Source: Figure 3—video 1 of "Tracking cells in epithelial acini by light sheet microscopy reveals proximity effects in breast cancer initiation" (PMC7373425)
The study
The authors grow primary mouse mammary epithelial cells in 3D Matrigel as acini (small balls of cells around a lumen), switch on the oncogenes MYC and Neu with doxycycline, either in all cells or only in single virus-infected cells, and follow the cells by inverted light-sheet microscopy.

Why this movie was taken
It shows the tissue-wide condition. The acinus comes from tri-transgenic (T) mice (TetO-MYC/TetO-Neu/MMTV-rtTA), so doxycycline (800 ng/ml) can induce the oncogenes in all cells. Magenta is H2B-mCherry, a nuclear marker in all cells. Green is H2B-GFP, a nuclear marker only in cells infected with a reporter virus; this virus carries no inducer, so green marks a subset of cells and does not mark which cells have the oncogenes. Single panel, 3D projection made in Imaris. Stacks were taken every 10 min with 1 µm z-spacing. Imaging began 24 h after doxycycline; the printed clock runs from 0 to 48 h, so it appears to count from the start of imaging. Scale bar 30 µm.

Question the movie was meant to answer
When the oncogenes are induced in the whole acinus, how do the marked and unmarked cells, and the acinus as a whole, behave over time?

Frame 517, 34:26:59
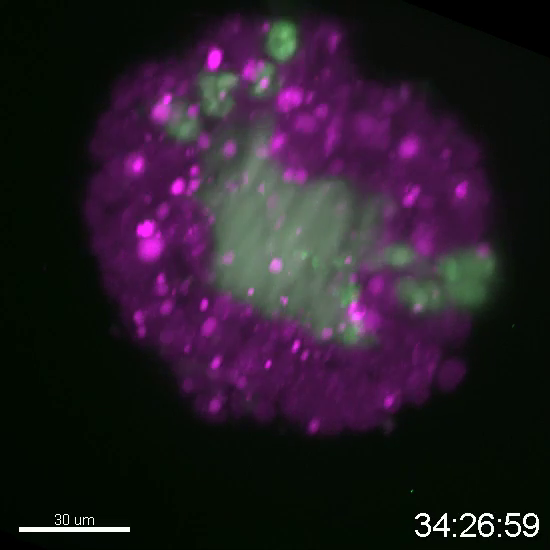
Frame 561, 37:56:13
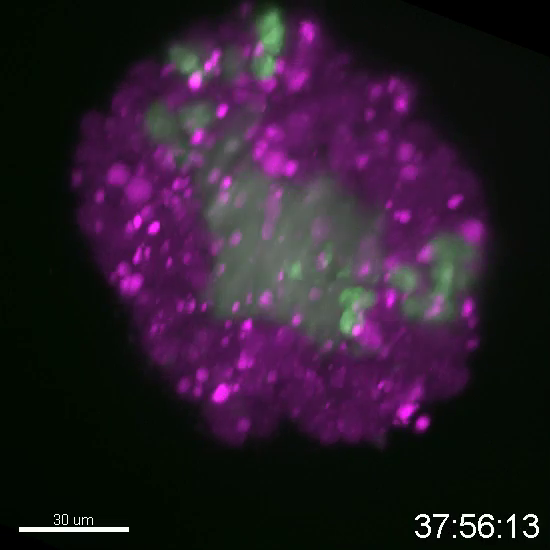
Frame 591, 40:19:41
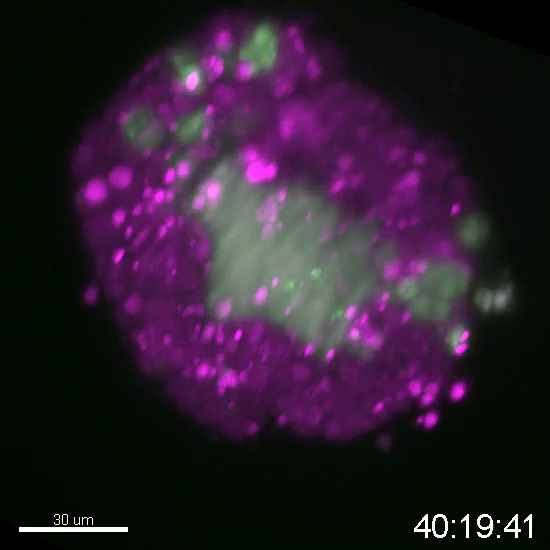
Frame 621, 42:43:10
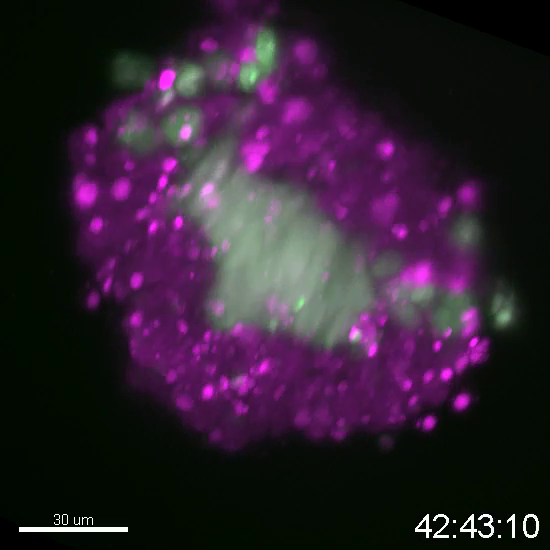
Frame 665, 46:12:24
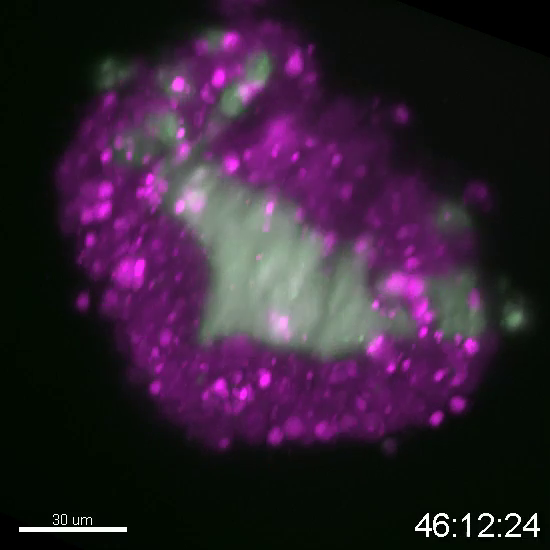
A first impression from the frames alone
Infected families stop clear division after two clustered rounds. Seen: all six starting cells divide by 8:27, a second cluster runs from about 19:06 to 24:41 with one more at 28:22, and no clear infected division follows for more than 18 h apart from ambiguous bars near 47-48 h. Followed upper cells took about 15-20 h per cycle, so a third round should have begun before about 44 h. Inference: arrest, replacement by death, crowding, oncogene-induced stress or phototoxicity. Clustering of the first two rounds might reflect entry prompted by induction. Dimming and overlap late in the movie could hide some divisions.

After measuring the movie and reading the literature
Marked cells keep dividing after two rounds
In this oncogene-driven ball of breast cells the green-marked cells do not clearly stop after two rounds: frame-by-frame checking finds five likely later divisions, two of them well supported, though a slowing cannot be ruled out.

The first reader proposed that the H2B-GFP families divide in two clustered rounds and then stop for more than 18 h. The two rounds are there; the stop is not supported.

The limits come first. No 3D tracking is possible here, so links between rounds rest on position. Unlabelled mitoses could not be scored, and there is no second T acinus or no-dox control. In a two-colour test, three of my five late events lack a clear mCherry split, and most green splits are shallower than in controls.

Frame by frame, the first round has six divisions ending about 8:25, and the second cluster at least seven events at 19-25 h. These set the pattern: a nucleus condenses to a bright plate, separates into two bars within one or two steps, and rounds up.

I find five such sequences after 28:22. Two are well supported. In the right family a bar at frame 605 becomes two bars 14 um apart at 607 (about 41:30), split in green and mCherry, although an older nucleus lies between them. In the upper-left family a 38.6 um2 nucleus becomes a 14.0 um2 plate and then two matched daughters in the last half hour; this falls among the bars the first reader called ambiguous. Three are probable: about 34:35, 36:25 and 38:06. The 38:06 event splits in both colours but is crowded; the other two rest on green shape. One lookalike was an overlying mCherry body and one bright body may be dying; neither counts.

For the claimed stop to hold to 47 h, four sequences would all have to be false, which I think unlikely. Their times, 34-42 h, also fit the 15-20 h cycle that the first reader measured. That fit is inference.

Slowing remains open. Five late events against at least seven earlier, from a larger pool, could be real or could reflect glow and overlap. Deaths contribute: at least three infected nuclei or groups break up after 29 h.

The source paper reports swift expansion with apoptosis in T acini, many GFP cells in other T acini at 96 h, and repeated branching in B lineage trees. One B acinus plateaus late in marked-cell number. Video 2 has one verified mitosis at about 40 h.

No cause was tested. The arrest, and mechanisms built on it, should be dropped; tracking the deposited stacks would settle slowing.

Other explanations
1. True stop of infected divisions from 28:22 until at least 47 h: about 0.05. Needs E, D, B and A all to be false. For: weak mCherry splits in B and A. Against: E and D split in both colours.
2. Partial slowing or longer cycles, with divisions continuing: about 0.25, compatible with the best explanation. For: at least 7 events, then 5; in one of the authors' B acini true marked-cell counts go 17, 61, 82, 76 at time points 1, 150, 300, 447, also a late plateau. Against: visibility falls over the same period; deaths remove lineages.
3. Loss by death limits family size: contributes, about 0.8. For: at least three break-ups after 29 h; the paper reports pronounced apoptosis. Not counted per lineage.
4. Late bars are overlapping nuclei or debris: about 0.05 for all five, but perhaps 0.3-0.4 for A alone and 0.2-0.3 for B alone. For: C was such a case.
5. Early clustering caused by induction, crowding or light: cannot tell; no no-dox T movie, and imaging starts 24 h after doxycycline. The video 2 mitosis at about 40 h shows only that this light dose does not stop every cell in a B acinus.

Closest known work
PMC7373425 (source, opened) is the nearest: same acinus, swift expansion with apoptosis, and repeated branching in B acini. It differs in giving no T lineage tree or mitosis timing.
PMC2409914 (opened, passages): MMTV-c-myc mice, where Myc drives both proliferation and apoptosis in mammary tissue; fixed tumour sections, no division time course.
PMC1910610 and PMC2394331 (search openings only, not opened): PERK limiting acinar proliferation, and c-Myc weakening G2/M arrest; loosely related.
Nothing is left as new: continued division with death is what the paper describes.

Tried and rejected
- Automatic condensation detector: finds the known early mitoses but also debris and rotation; used only as a pointer.
- Two-colour daughter test: 5 of 6 controls measurable; only E and D of 5 late events have mCherry dips in the control range, so B was lowered from clear to probable.
- Unlabelled mitoses: 99 spots, top 24 look like debris; never shown to recover a known mitosis, so uninformative.
- C rejected, H not counted.
- First video 2 crop missed the mitosis; corrected.
- Dropped my earlier claim that sparse stills caused the miss: the first reader cites times that are not on the sheets I have.

